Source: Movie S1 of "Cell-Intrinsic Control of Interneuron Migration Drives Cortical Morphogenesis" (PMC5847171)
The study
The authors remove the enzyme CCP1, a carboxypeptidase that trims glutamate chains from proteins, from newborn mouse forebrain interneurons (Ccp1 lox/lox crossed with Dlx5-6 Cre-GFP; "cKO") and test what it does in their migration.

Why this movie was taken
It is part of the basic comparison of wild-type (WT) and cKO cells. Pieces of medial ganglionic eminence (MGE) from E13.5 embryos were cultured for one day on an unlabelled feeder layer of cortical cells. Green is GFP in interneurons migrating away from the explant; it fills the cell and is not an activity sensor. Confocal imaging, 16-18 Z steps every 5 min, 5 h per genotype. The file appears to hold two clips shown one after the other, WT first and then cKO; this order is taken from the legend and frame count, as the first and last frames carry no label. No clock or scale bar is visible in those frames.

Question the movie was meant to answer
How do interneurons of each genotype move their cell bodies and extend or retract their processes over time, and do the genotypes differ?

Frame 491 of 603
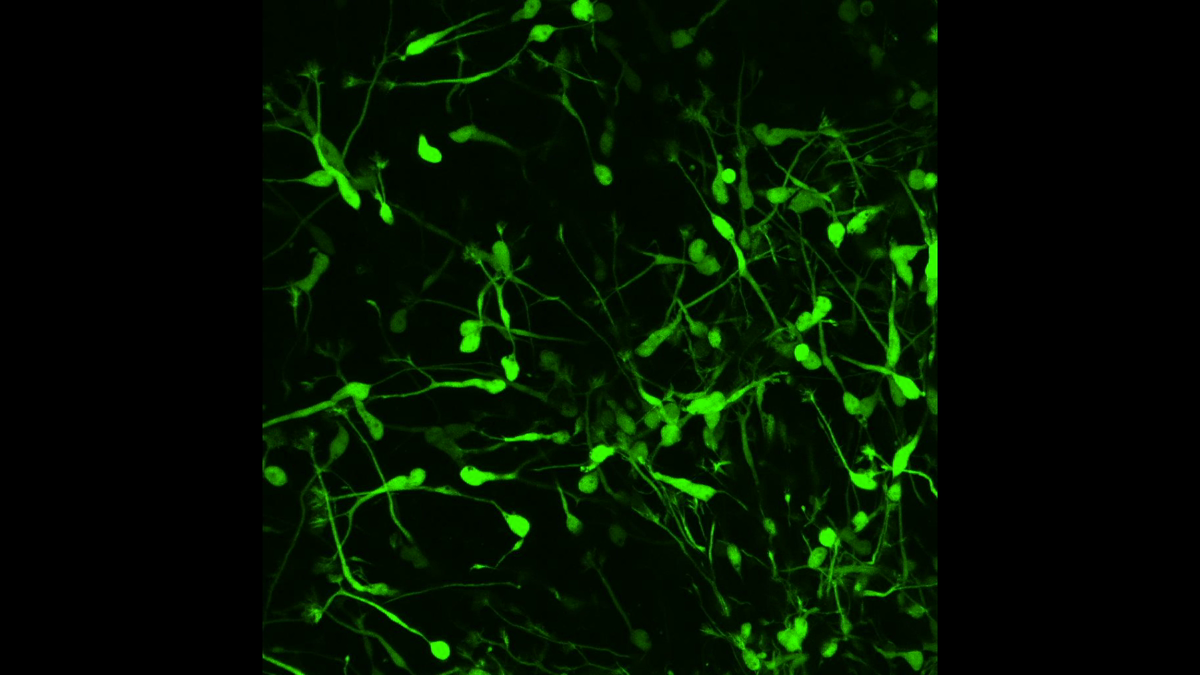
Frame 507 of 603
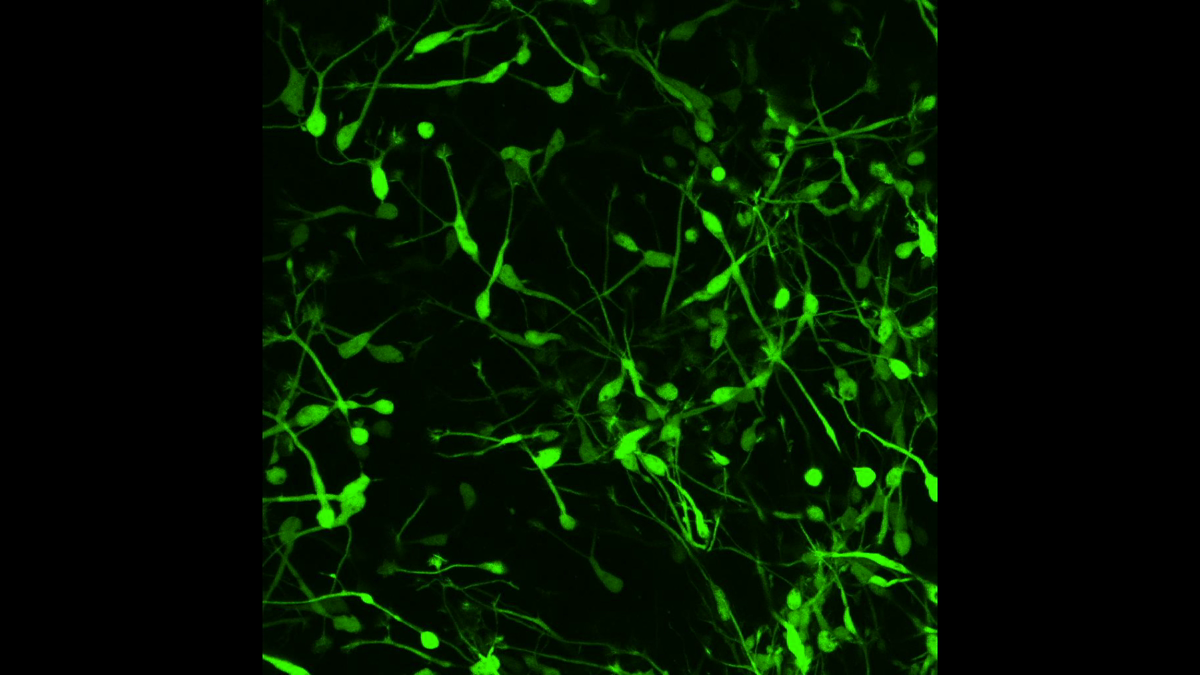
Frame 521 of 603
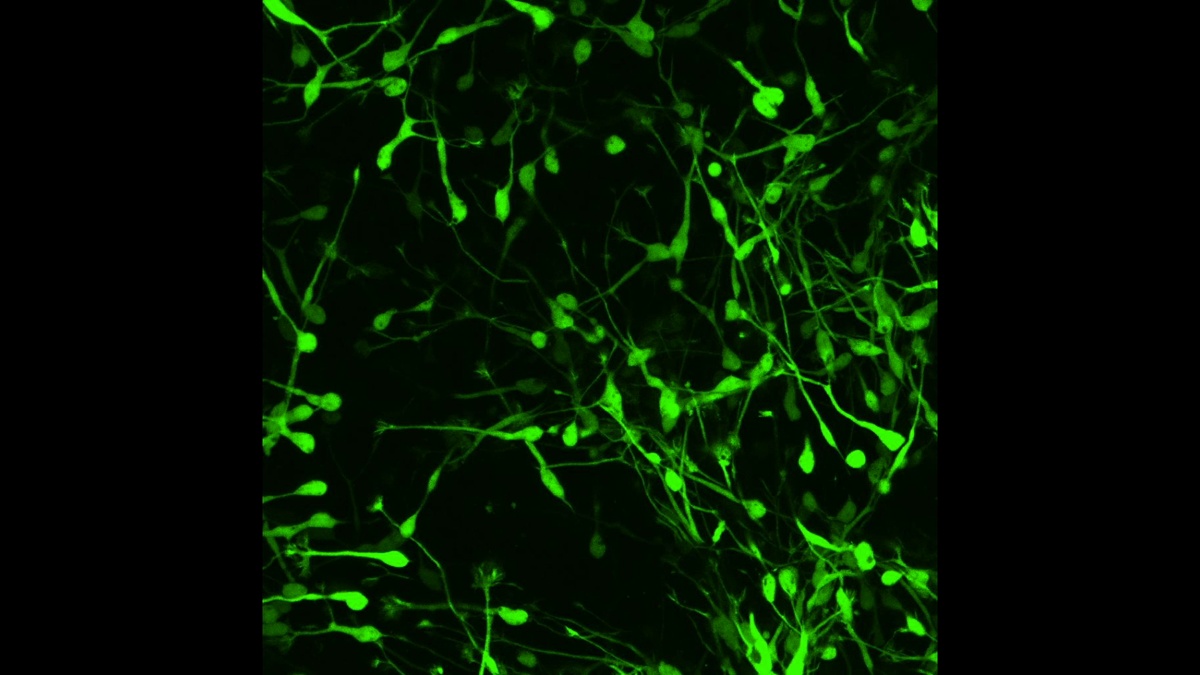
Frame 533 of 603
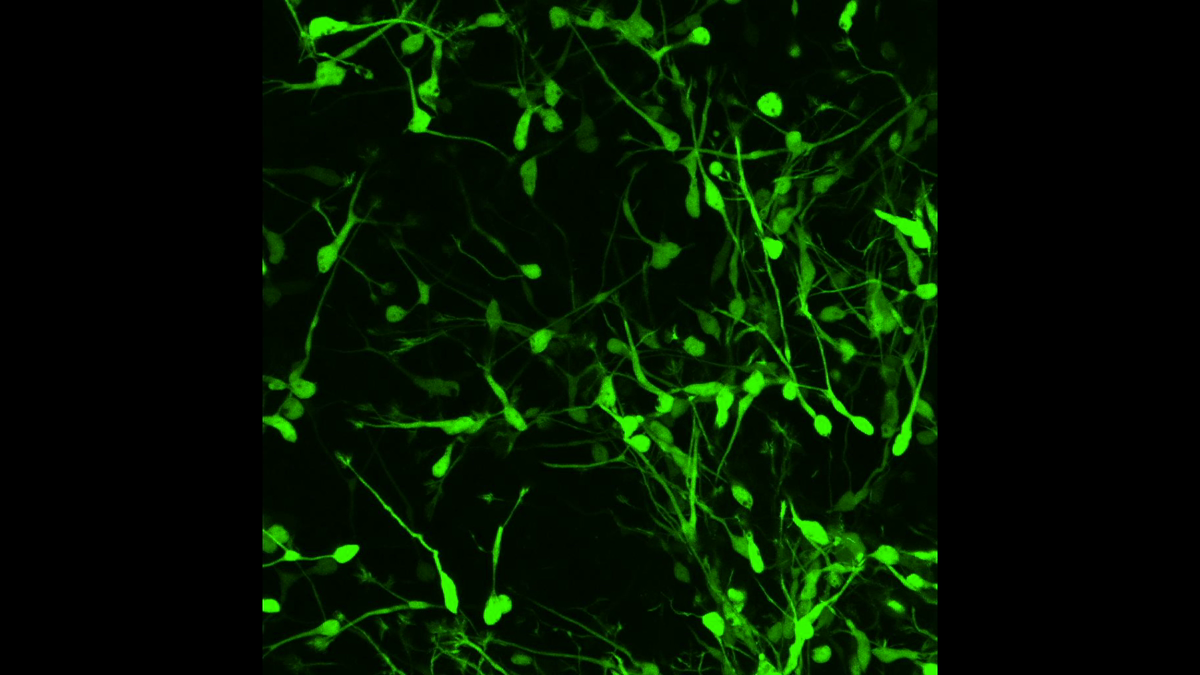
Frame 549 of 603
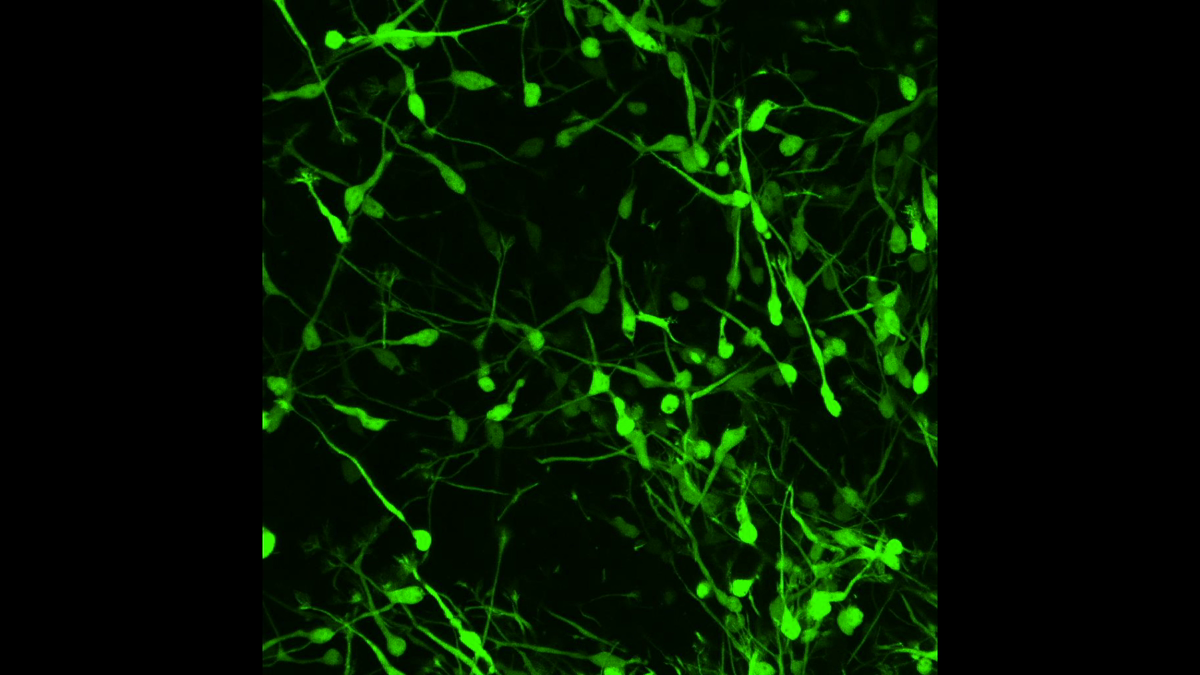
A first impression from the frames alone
Two growth cones close on a rounded cell body, which dims, shrinks and disappears between them within about 15 min. Seen: a processless smooth sphere was approached from opposite sides by two growth cones. It dimmed and shrank between them and was gone, while both processes stayed and kept growing. Inference: migrating interneurons may break up or engulf dying neighbours with their growth cones, a role the background does not mention. A second small sphere near the upper cluster, not seen to be wrapped, persisted through many exposures, so disappearance is not the fate of every round body. Detachment, drift out of the Z range, or clearance by an unlabelled feeder or glial cell remain possible.

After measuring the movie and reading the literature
Dying neuron vanishes as two growth cones arrive
A young migrating nerve cell pulled in its process, shrank to a ball and disappeared just as the tips of two neighbours closed around it, but three other balls in the same movie were lost without being enclosed, so there is no good evidence that the neighbours removed it.

Migrating interneurons lead with a growth cone. In the cKO clip two of these reach one smooth round GFP body from opposite sides and surround it in the projected image, and within three 5-min exposures it is gone. This single event is real: its bright area falls from 172 px at first touch (509) to 136, 89 and 0 (519), and its core from 230 to 204, 177 and 30, while neighbours stay bright.

What cannot be tested comes first. The file is a one-colour projection, so depth, death, uptake and the presence of unlabelled cells are all unmeasured.

Going back in time, the sphere is a neuron that withdrew its leading process from about frame 465 and rounded up by 497. It shrank from 420 to 111 px and dimmed briefly before either growth cone arrived. Against a simple decline, it then recovered to 174 px before the final fall. Withdrawal and shrinkage suggest a dying cell.

The useful comparison is with other such bodies. Three in the same movie were lost without being enclosed. One is clean: a WT body at (482,272) goes from 321 to 190 to 75 px with a dim centre, then nothing, separated by a gap from the neighbouring process at the end. The second, cKO (690,232), dwindles from 112 to 58 px to a remnant, but a growth cone had just passed beside it. The third, cKO (669,401), is lost in one exposure in a crowded area and may have left focus. They were picked by eye from 13 inspected candidates, so they show that enclosure is not needed, not how often it matters. The sphere cited as persistent was also lost, in one exposure, after neurites had touched it. In the ML7 clip of Movie S4 round bodies last for hours among processes, but the drug weakens that control.

The best account is a dying neuron losing its GFP by rupture or to an unlabelled feeder cell while growth cones passed over it (about 70%). Drift out of the imaged depth and engulfment by the growth cones are each about 15%. For engulfment stand the timing and the two branches still framing the empty site; against it, no fragment was seen entering either process.

The paper's text, Figures 1 and S1 and mmc7 do not describe the event; Figures 2-7 and S2-S6 were not viewed. The nearest paper I opened, PMC3312890, already films migrating neurons touching corpses and astrocytes engulfing them. Only the paired enclosure is left as new, seen once. Two-colour cells with Z stacks and a phagosome reporter would decide.

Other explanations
1. Engulfment or break-up by the growth cones, about 15%. For: timing, apparent enclosure, regained area before contact then steady fall during it, branches left framing the site. Against: no bright fragment seen entering either process, though quenched or small pieces would be missed; shrinkage began earlier; loss without enclosure in 3 bodies.
2. Drift out of the Z range, about 15%. For: loose fragments drift here (WT, 227-239); the second cKO sphere vanished in one exposure without shrinking; the target's area and brightness went down and up before contact. Against: it faded over three exposures at a fixed position while the growth cones stayed in view.
3. Display artefact, bleaching or splice, under 1%: neighbours and control sphere stay bright, repeats understood.
4. A living cell rounding to move or divide, unlikely: no regrowth, daughters or continued track.
5. Effect special to loss of CCP1: not testable from one clip per genotype; one WT body also shrinks and vanishes.

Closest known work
PMC3312890 (opened at search passages): mixed mouse neuron and glia cultures, films read at 5 min per image. Same: neurons round up and die, migrating neurons touch corpses, and astrocytes gather and engulf whole corpses. Differs: scratch injury; 21 of 26 neurons that touched corpses died; no two growth cones enclosing a corpse in the passages read. Left as new: only the paired enclosure, seen once and without evidence of uptake.
PMC4553390 and PMC9674339 (abstracts only; not opened): microglia engulf dying neurons in zebrafish. Same: removal of dying neurons. Differs: professional phagocyte, organism.
From memory, leads only: phagocytic doublecortin-positive progenitors and neural crest cells; checks did not retrieve these. Six searches returned no report of migrating interneuron growth cones engulfing a neuron, which is not proof that none exists.

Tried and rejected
Checked repeated or spliced frames, bleaching against a control sphere, and the sphere's origin. An automatic search for vanishing compact bodies gave 12 WT, 53 cKO, 15 DMSO and 35 ML7 hits. I inspected 13 as strips: 3 of 6 in the main movie looked like true losses, the rest there were moving or overlapped cells (704,129 is ambiguous), and 7 of 7 in mmc4 looked like moving cells. The 3 comparison bodies were therefore chosen by eye from this list, and no rate with or without contact can be given. Another WT candidate (724,122) was a living cell plus a drifting fragment and was dropped. The area measure fails when a sphere overlaps another cell (control at 539-543 reads 0 although it is visible). No genotype comparison: one clip each, at different density.

